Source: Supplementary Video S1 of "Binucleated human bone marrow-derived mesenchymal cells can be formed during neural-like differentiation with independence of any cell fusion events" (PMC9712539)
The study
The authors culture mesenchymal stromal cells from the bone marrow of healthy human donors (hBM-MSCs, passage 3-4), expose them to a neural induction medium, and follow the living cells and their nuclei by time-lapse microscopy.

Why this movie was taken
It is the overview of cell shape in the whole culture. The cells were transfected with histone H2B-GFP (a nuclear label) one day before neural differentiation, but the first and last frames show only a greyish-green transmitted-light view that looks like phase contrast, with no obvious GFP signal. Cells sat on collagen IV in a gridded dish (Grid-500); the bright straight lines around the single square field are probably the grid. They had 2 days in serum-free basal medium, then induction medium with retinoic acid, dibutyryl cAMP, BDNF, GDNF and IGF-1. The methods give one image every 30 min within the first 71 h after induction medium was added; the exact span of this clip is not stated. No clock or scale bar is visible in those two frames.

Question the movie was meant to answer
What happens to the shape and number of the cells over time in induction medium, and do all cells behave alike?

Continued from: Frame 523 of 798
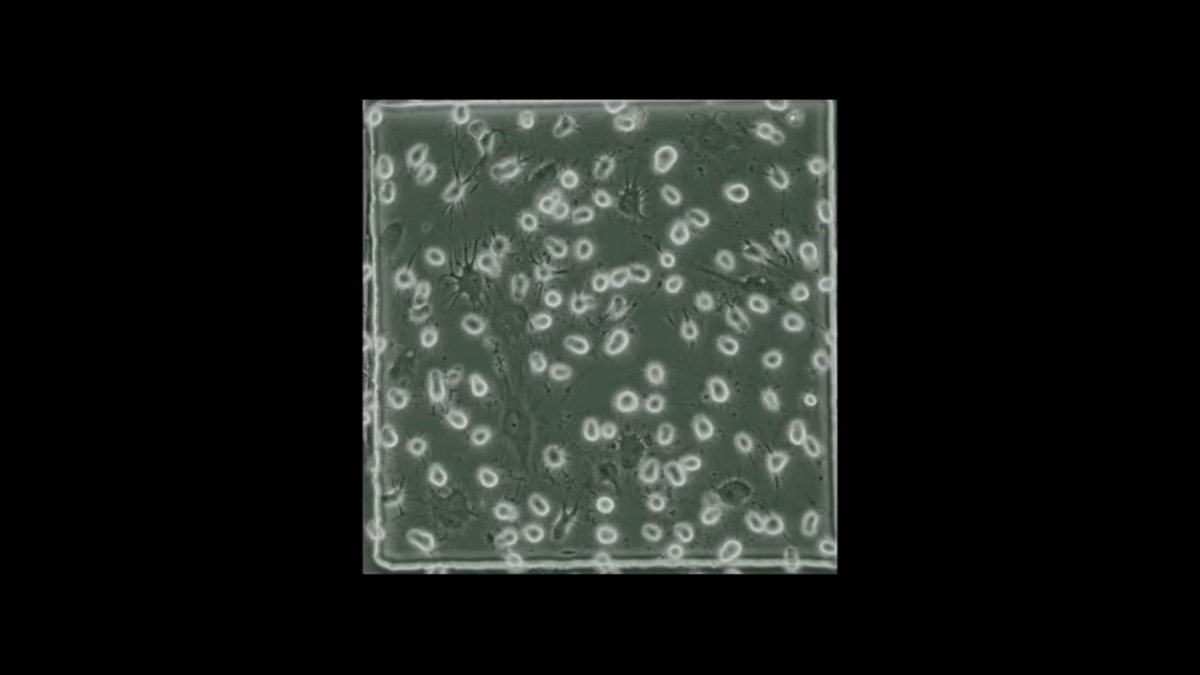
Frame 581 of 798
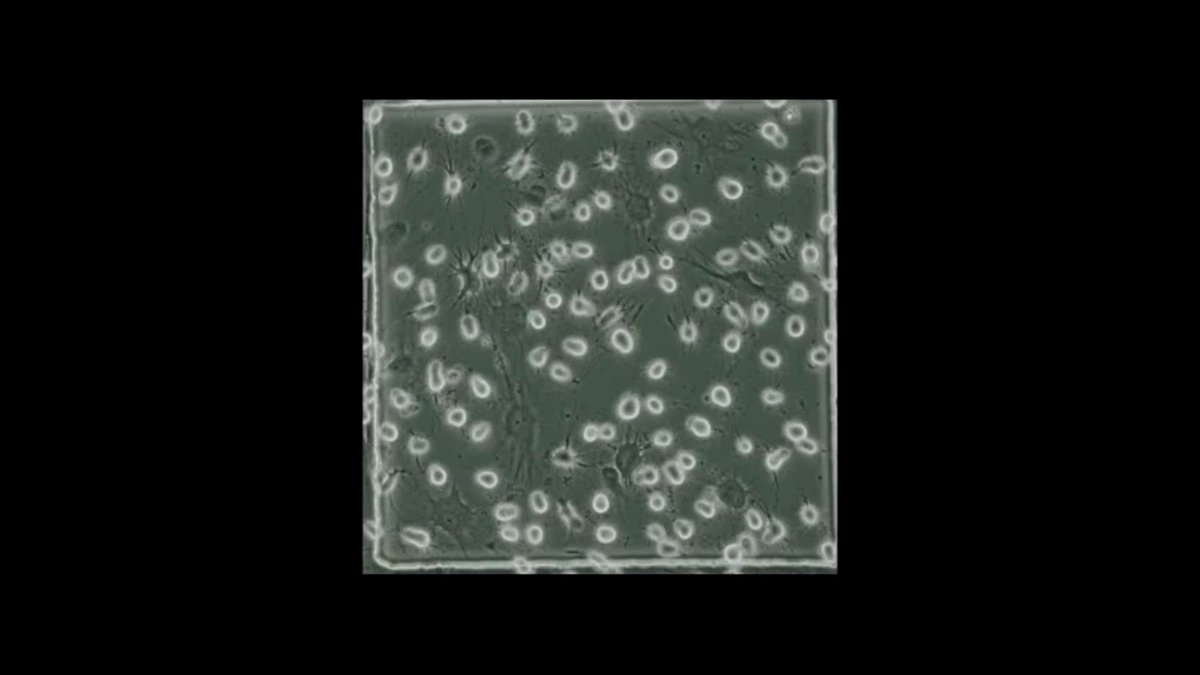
The stromal cells still swing between contraction and spreading, and the dark star left of centre shows how readily one cell does both. Rounded membrane bulges first fill gaps between its left-hand arms and the body spreads, then it narrows into a thin, notched bar. Its arms remain attached, so local protrusion probably gives way to renewed actomyosin tension around surviving adhesions.

Near the upper left, a pair of loosely rounded cells gives way early to a dark, halo-free disc, so at least one has probably flattened. The star above centre loses its spikes to a faint sheet. Low in the centre, a spread cell instead gathers late into a dark, armed body, while a spiky round neighbour extends a process toward it, too long for its former outline and probably new growth.

In the upper cluster, round cells crowd together, then separate. One becomes ragged and granular, with small bright beads on the clump beforehand; blebbing death is plausible, but its fate is uncertain. I see no clear division.

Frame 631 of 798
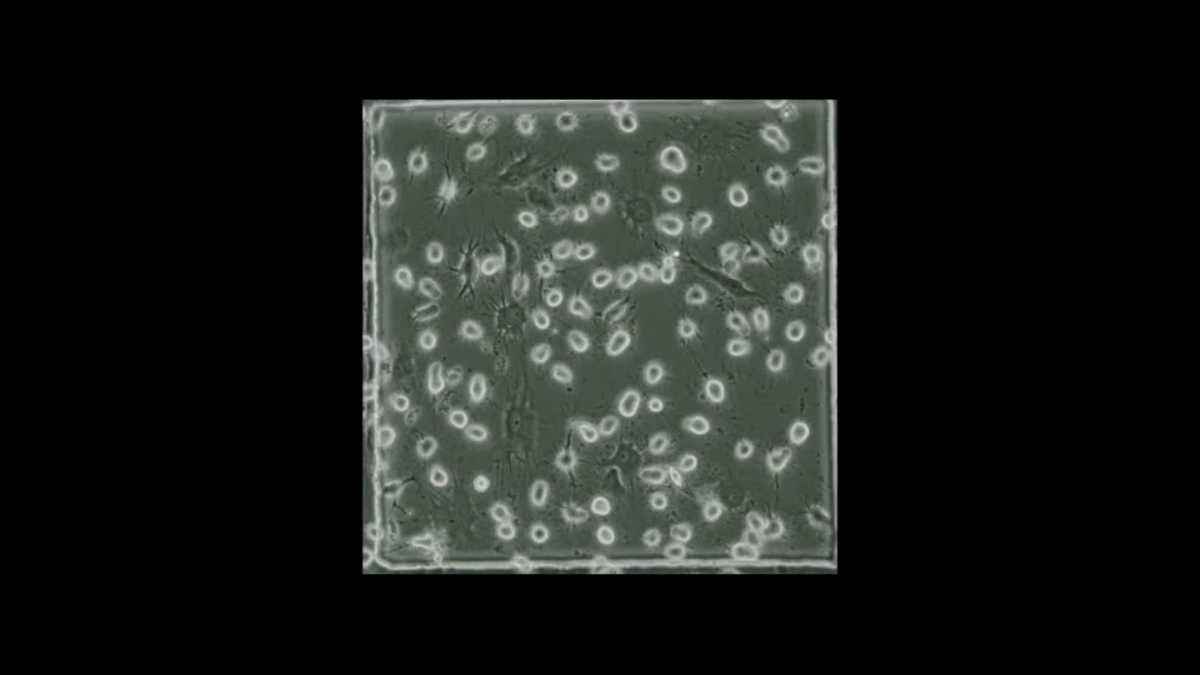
The stromal cells still contract and respread independently. In the upper left, a haloed spiky cell keeps its form for most of the interval, then abruptly flattens into a dark spindle. Left of centre, an almost invisible spread cell does the opposite, condensing late into a dark, short-spiked disc. Its rim probably pulls in under actomyosin tension between remaining adhesions. The dark star nearby narrows while its forked arms stay attached. The thin cell at the right spreads, then gathers into a thick spindle.

Low in the centre, the process I called new growth disappears while its cell shows strands above and below, so that link was temporary. A thin strand now runs from a smoothing round cell to a neighbour, but its origin is unclear.

Beside the spindle's tail, a small round cell becomes beaded, and an oval cell at the lower left turns ragged late; blebbing or death is possible. A pale body appears beside a round cell at the right, but no cleavage is visible.

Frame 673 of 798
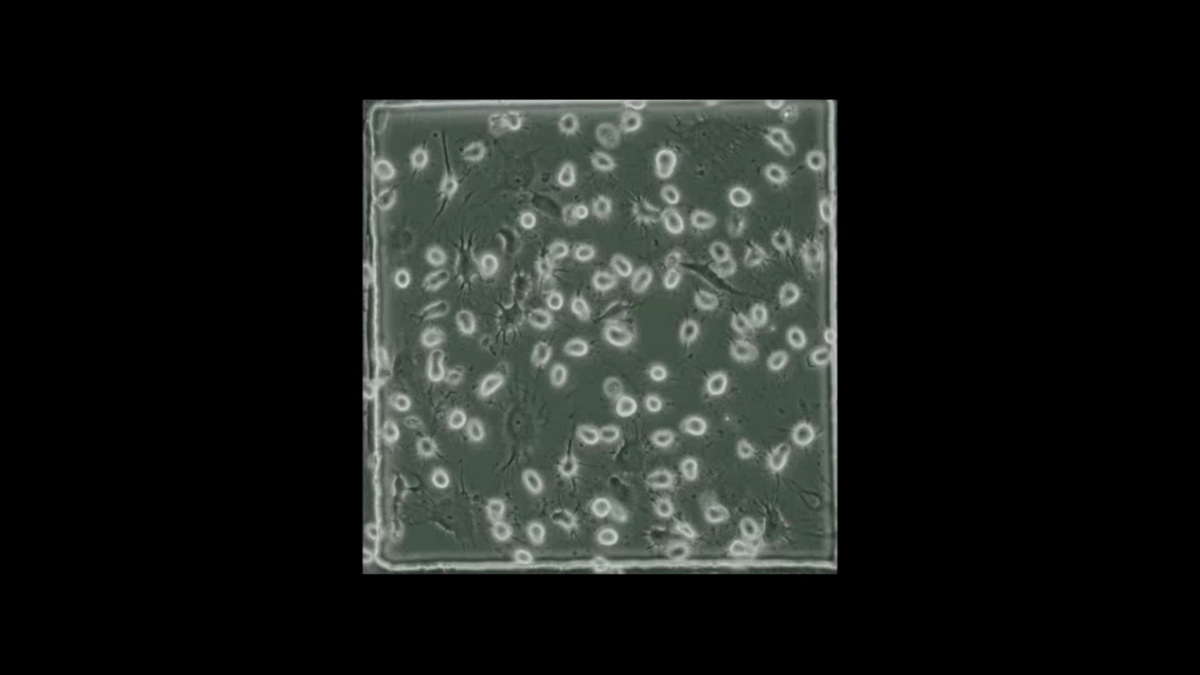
The stromal cells are still exchanging contracted and spread forms, and one now shows outgrowth that is built on an older strand. In the upper left, a haloed star becomes bipolar over about 2 h. A thin strand already ran from its upper side; it darkens into a solid arm that reaches slightly beyond the strand's former tip, while a short spike on the opposite side roughly doubles in length. New protrusion and adhesion are likely, but the old strand seems to have set the direction. Earlier arms were withdrawn, so persistence matters more than shape.

Other cells change independently. The nearly invisible sheet above centre condenses into a dark star, then thickens enough to regain a halo, while the dark spindle near the upper left thins into a faint sheet. The large flat cell low in the centre gathers its fan of lower strands into a forked tail, probably under actomyosin tension.

The ragged cell at the lower left shrinks to a compact body on a few strands and is gone in the next image, 30 min later; the flat sheet with a nucleus beside it was there before. A small bright sphere nearby also vanishes between images. Detachment, perhaps of dying cells, fits better than flattening. Pale round bodies appear late, perhaps loose cells; I see no clear division.

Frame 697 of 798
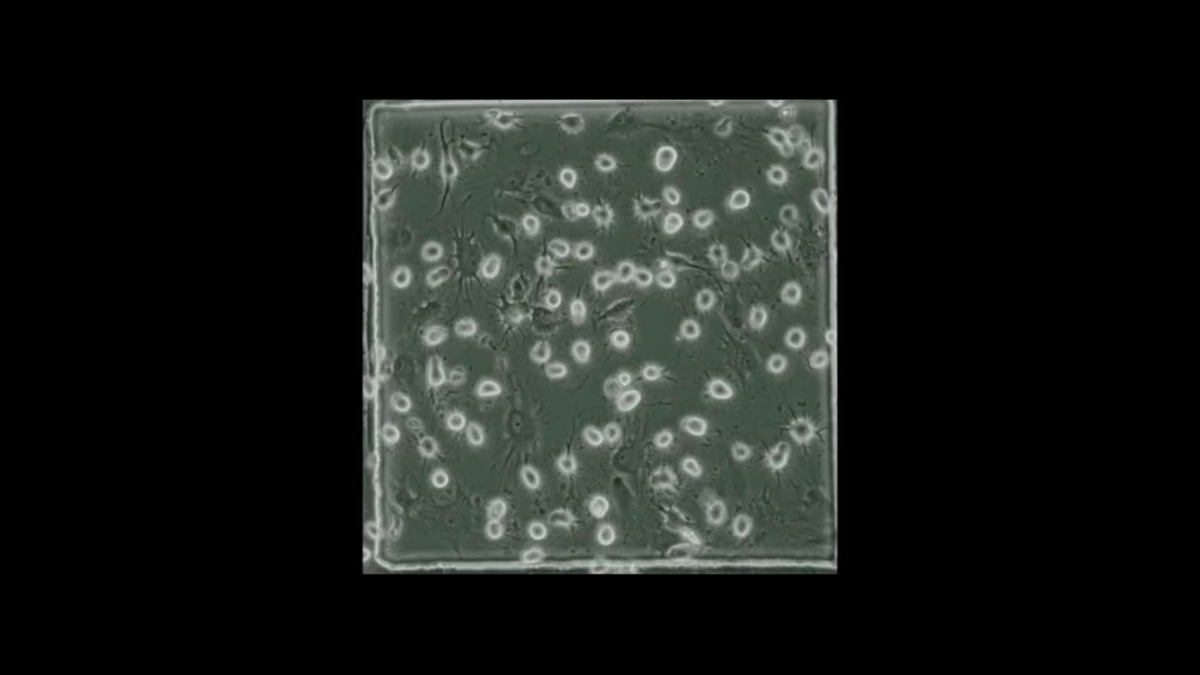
The balance now tips toward spreading: several haloed stromal cells flatten, each on its own schedule, while few contract. At the right, a rounded cell becomes ragged and then a granular, nearly invisible patch, and a neighbour beside it flattens half an hour later into a long, faint spindle. The spiky cell at the right edge also becomes a granular sheet, a haloed cell at the upper edge darkens, then spreads, and the dark star near the bottom right fades. Renewed adhesion and Rac-driven protrusion are probably overcoming cortical tension; the cells' unsynchronised timing argues against one sudden trigger.

The bipolar cell at the upper left keeps its arms, but its body moves, mainly late, along the upper arm, whose end widens into a loop. The lower arm does not shorten; it trails, with its tip drawn forward only a little. Moving the body between anchored arms resembles migration more than a stationary neuron-like cell. The dark star left of centre shows a diffuse brightness over its body in the last image, which could be brief thickening or a loose cell lying on it.

A small bright sphere appears beside a pale body near the centre, but no cleavage is visible. Another pale body apparently jumps across the upper culture, favouring loose cells.

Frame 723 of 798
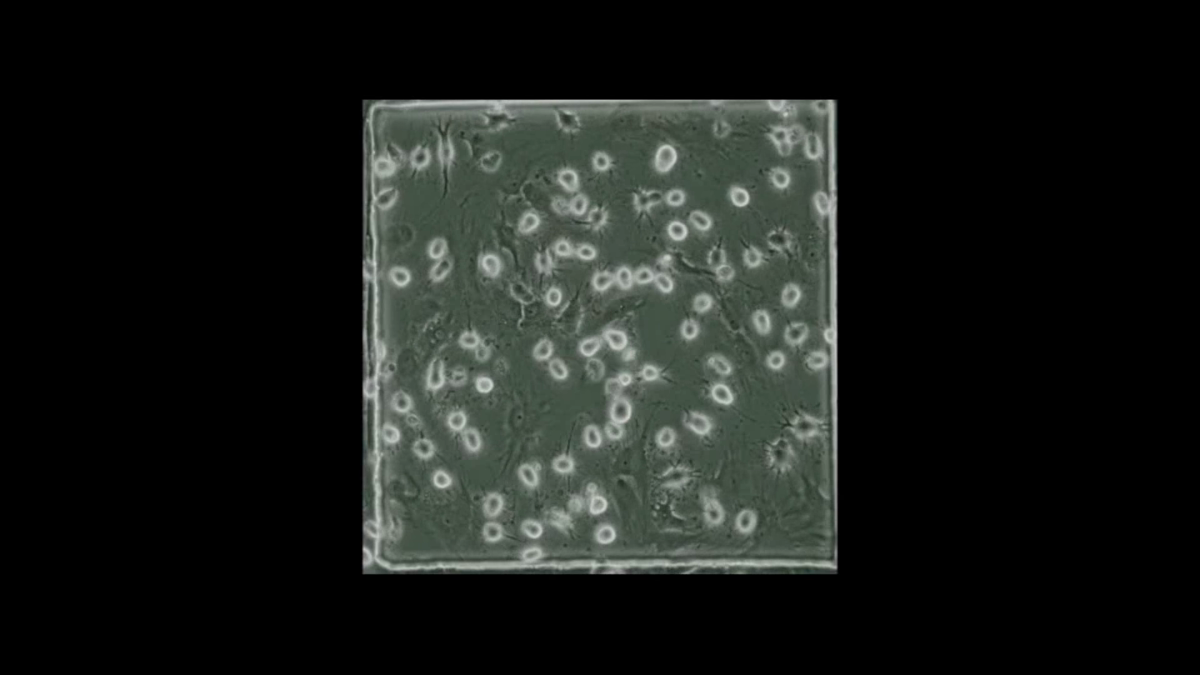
The tilt toward spreading continues: more haloed or dark stromal stars thin out as adhesion and protrusion probably outpace cortical tension. Left of centre, one star fades into an almost invisible sheet, while the star beside it becomes a dark, branched cell and then spreads as well, leaving a thin ridge where its edge meets a neighbour and a nucleus visible next to it. Two haloed stars at the lower right darken late but keep their spikes, so they are only partway through flattening.

The bipolar cell keeps moving toward its upper arm: the loop there gives way to a fork, and the tip of the rear arm is pulled forward with the body while the arm keeps about the same length. Front anchoring and rear detachment of this kind support migration over a stationary neurite.

A few cells go the other way. A bean-shaped cell on the left compacts into a bright sphere, and a mottled one near the bottom becomes lobed, with pale bodies beside it late on; blebbing is plausible, but death is unproven. No clear division is visible.

One image covers 30 min, so changes that look abrupt may have taken most of that time.

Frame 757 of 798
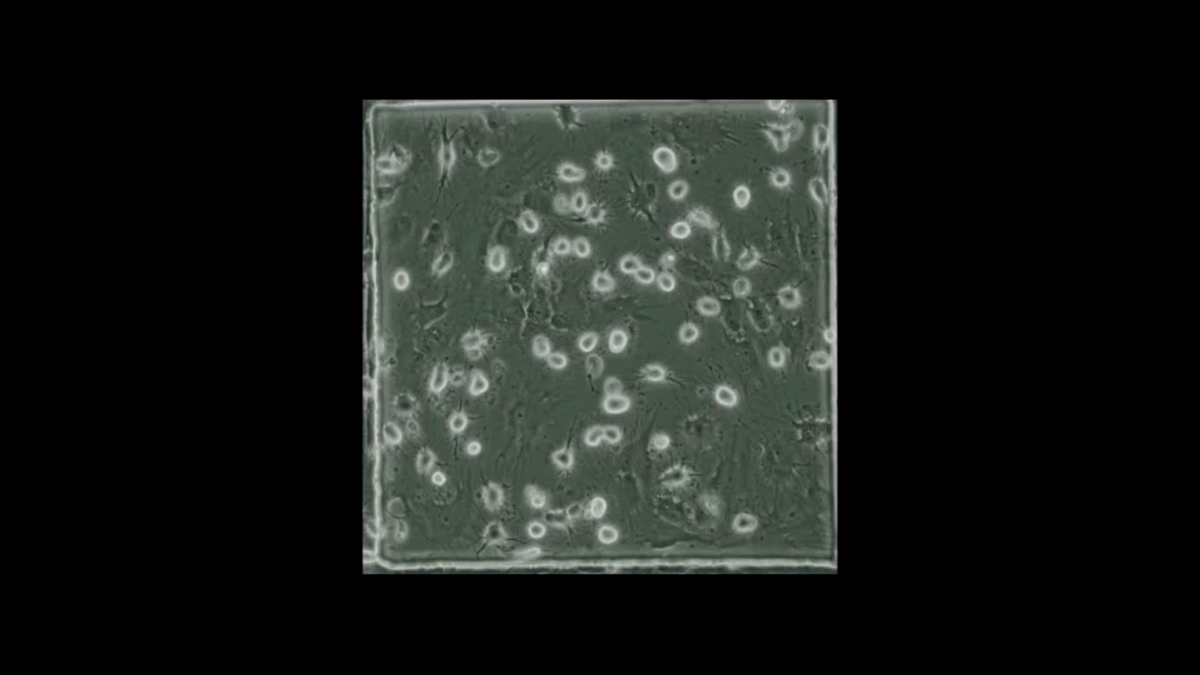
Respreading still outpaces contraction, and one cell right of and below centre shows its stages. Its ragged, haloed body shrinks to a bright core inside a short-spiked rim, then the halo goes and the cell fades to a granular sheet in the same place. Probably new adhesions let protrusions fill between the spikes while cortical tension drops. A star near the lower right also fades to a sheet, the star above centre becomes dark and flat with longer arms, and a round cell on the left flattens. Fewer haloed cells therefore need not mean cell loss.

The bipolar cell at the upper left stops advancing: its body thickens and its rear arm splits into short branches, so the migration I described was not sustained.

A few rounded cells, at the lower left and below centre, instead compact into small bright spheres. Mitotic rounding, detachment or death is possible, but no pair forms. Some pale bodies appear and vanish in single steps, favouring loose cells or fragments, but others stay: near the centre one sits beside a haloed cell throughout, and a second lies over a dark, process-like strand. At least these have probably settled and stuck.

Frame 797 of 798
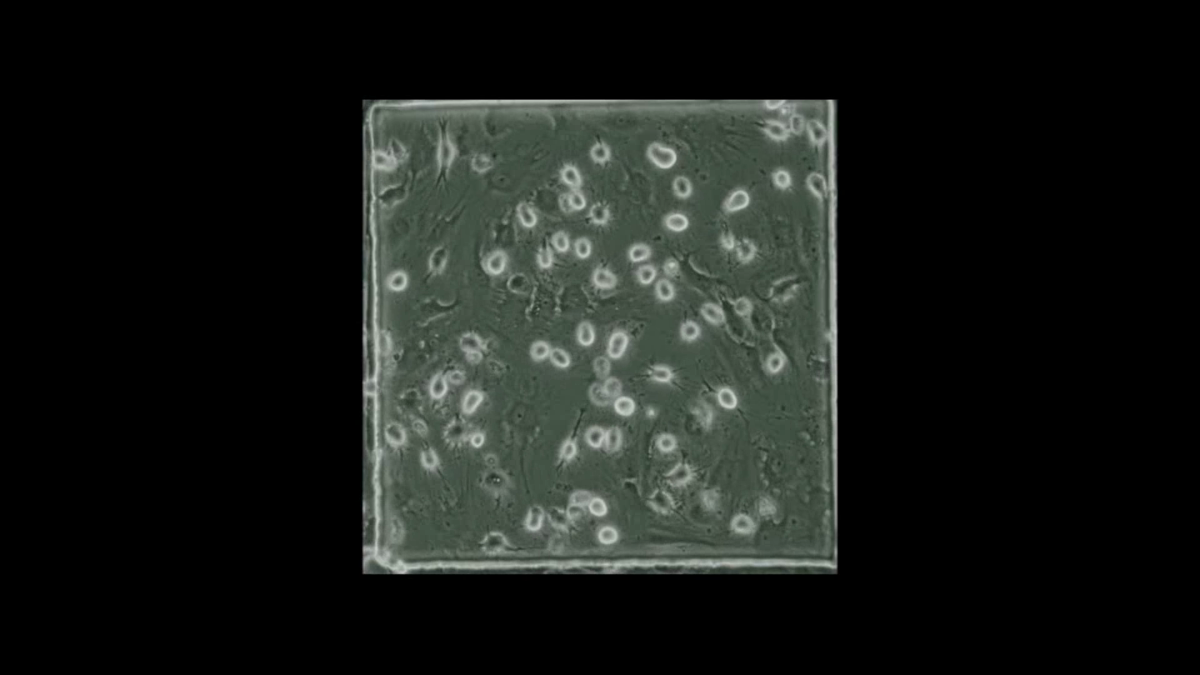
The stromal cells end the movie without settling into one form, and spreading still slightly outpaces contraction. The dark star above centre fades into a thin sheet, the star at the upper edge follows late, and two haloed cells at the lower left darken late, one with a nucleus-like centre becoming visible. Adhesion and protrusion probably exceed cortical tension there. Near the bottom, a spread area instead gathers late into a star with a long strand.

The bipolar cell at the upper left keeps both forked arms, now for about 9 h. It is the clearest neuron-like outline left, but the central two-armed cell held its arms longer before withdrawing them, so even this persistence is not proof of commitment, and shape does not show neuronal identity.

Of the small spheres I described, the lower-left one vanishes in one step, which fits detachment, while its neighbour stays single, giving no evidence for mitosis. A second pale body appears in one step in the cluster beside a haloed cell, with no cleavage visible, so it probably drifted in. About 50 haloed cells remain, half the peak, and they are still mobile in shape: the culture's response is reversible and unsynchronised rather than a uniform conversion.

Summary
These stromal cells hold their shape through a balance between actomyosin tension and adhesion and protrusion on collagen IV. Induction medium probably shifts that balance, perhaps through cAMP–PKA signalling. In related work, bone marrow stromal cells also round up with only retinoic acid and dibutyryl cAMP, and do not become neural-like in basal medium (PMC10848534), but this movie alone cannot identify the cause. It holds 97 images, each shown for 8 to 10 frames, so at 30 min per image it spans about 48 h. At frame 1 most cells are spindle-shaped or flat, lying in dense streams. They contract one by one, fastest in the first 2 h (frame 31) and mostly by about 10 h (frame 173), many passing through a star stage with anchored retraction strands, until most are round and haloed but still attached. From about frame 247 (15 h) some rebuild arms or flatten again while others contract, and this two-way exchange continues through frame 631 (38 h). Spreading then gains ground, clearly after about frame 640; by frame 797 thin, spread cells have replaced about half of the haloed ones. One cell at the upper left becomes bipolar near frame 657 and keeps two arms to the end.

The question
Largely answered for shape. Spread cells round up (frames 1 to 173), exchange round, star and flat forms (frames 247 to 631), and partly respread (frames 640 to 797). Cells do not behave alike; they share a repertoire but differ in timing, direction and persistence. Early arms are mostly retraction strands, while some later ones involve new protrusion, and neither establishes neuronal identity.

Number is only partly answered. Haloed cells rise from about 20 to 50 in 2 h, level off near 95 to 100, and fall to about 50 at the end. Many of those lost from this count are seen flattening in place, so it is not a death count. At least three compact cells at the lower left vanish between images late on (near frames 639, 647 and 781), probably by detaching. I saw no clear division, although one touching pair that separates near frame 107 cannot be fully excluded, and no widespread lysis.

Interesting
Rounded cells stay attached and keep deforming. Fourteen followed from frames 207 to 497 barely left their places while swinging between round and oval. I am fairly sure they are alive, less sure of the mechanism. In similarly rounded stromal cells the nucleus moves inside the cell and pushes out protrusions nearly free of actin filaments (PMC10848534), which rivals a contracting cortex. Test with H2B-GFP and an actin reporter in the same cells, and inhibit ROCK or myosin II.

Spreading gains ground late (frames 640 to 797). The inducing signal might fade, for example through cAMP analogue depletion or PKA desensitisation, or cells might lay down new matrix. The trend is measured, its cause a guess. Test by refreshing the medium, omitting single factors, and imaging a PKA reporter, with a basal-medium control.

Pale round bodies appear beside haloed cells late. Several arrive full size between two images, with no cleavage of a neighbour, and one then stays for about 7 h, from frame 673 to the end. That fits floating cells or fragments that settle better than division; whether they are alive is unknown. Test with H2B-GFP tracking, annexin V or a caspase reporter, and gentle washing.

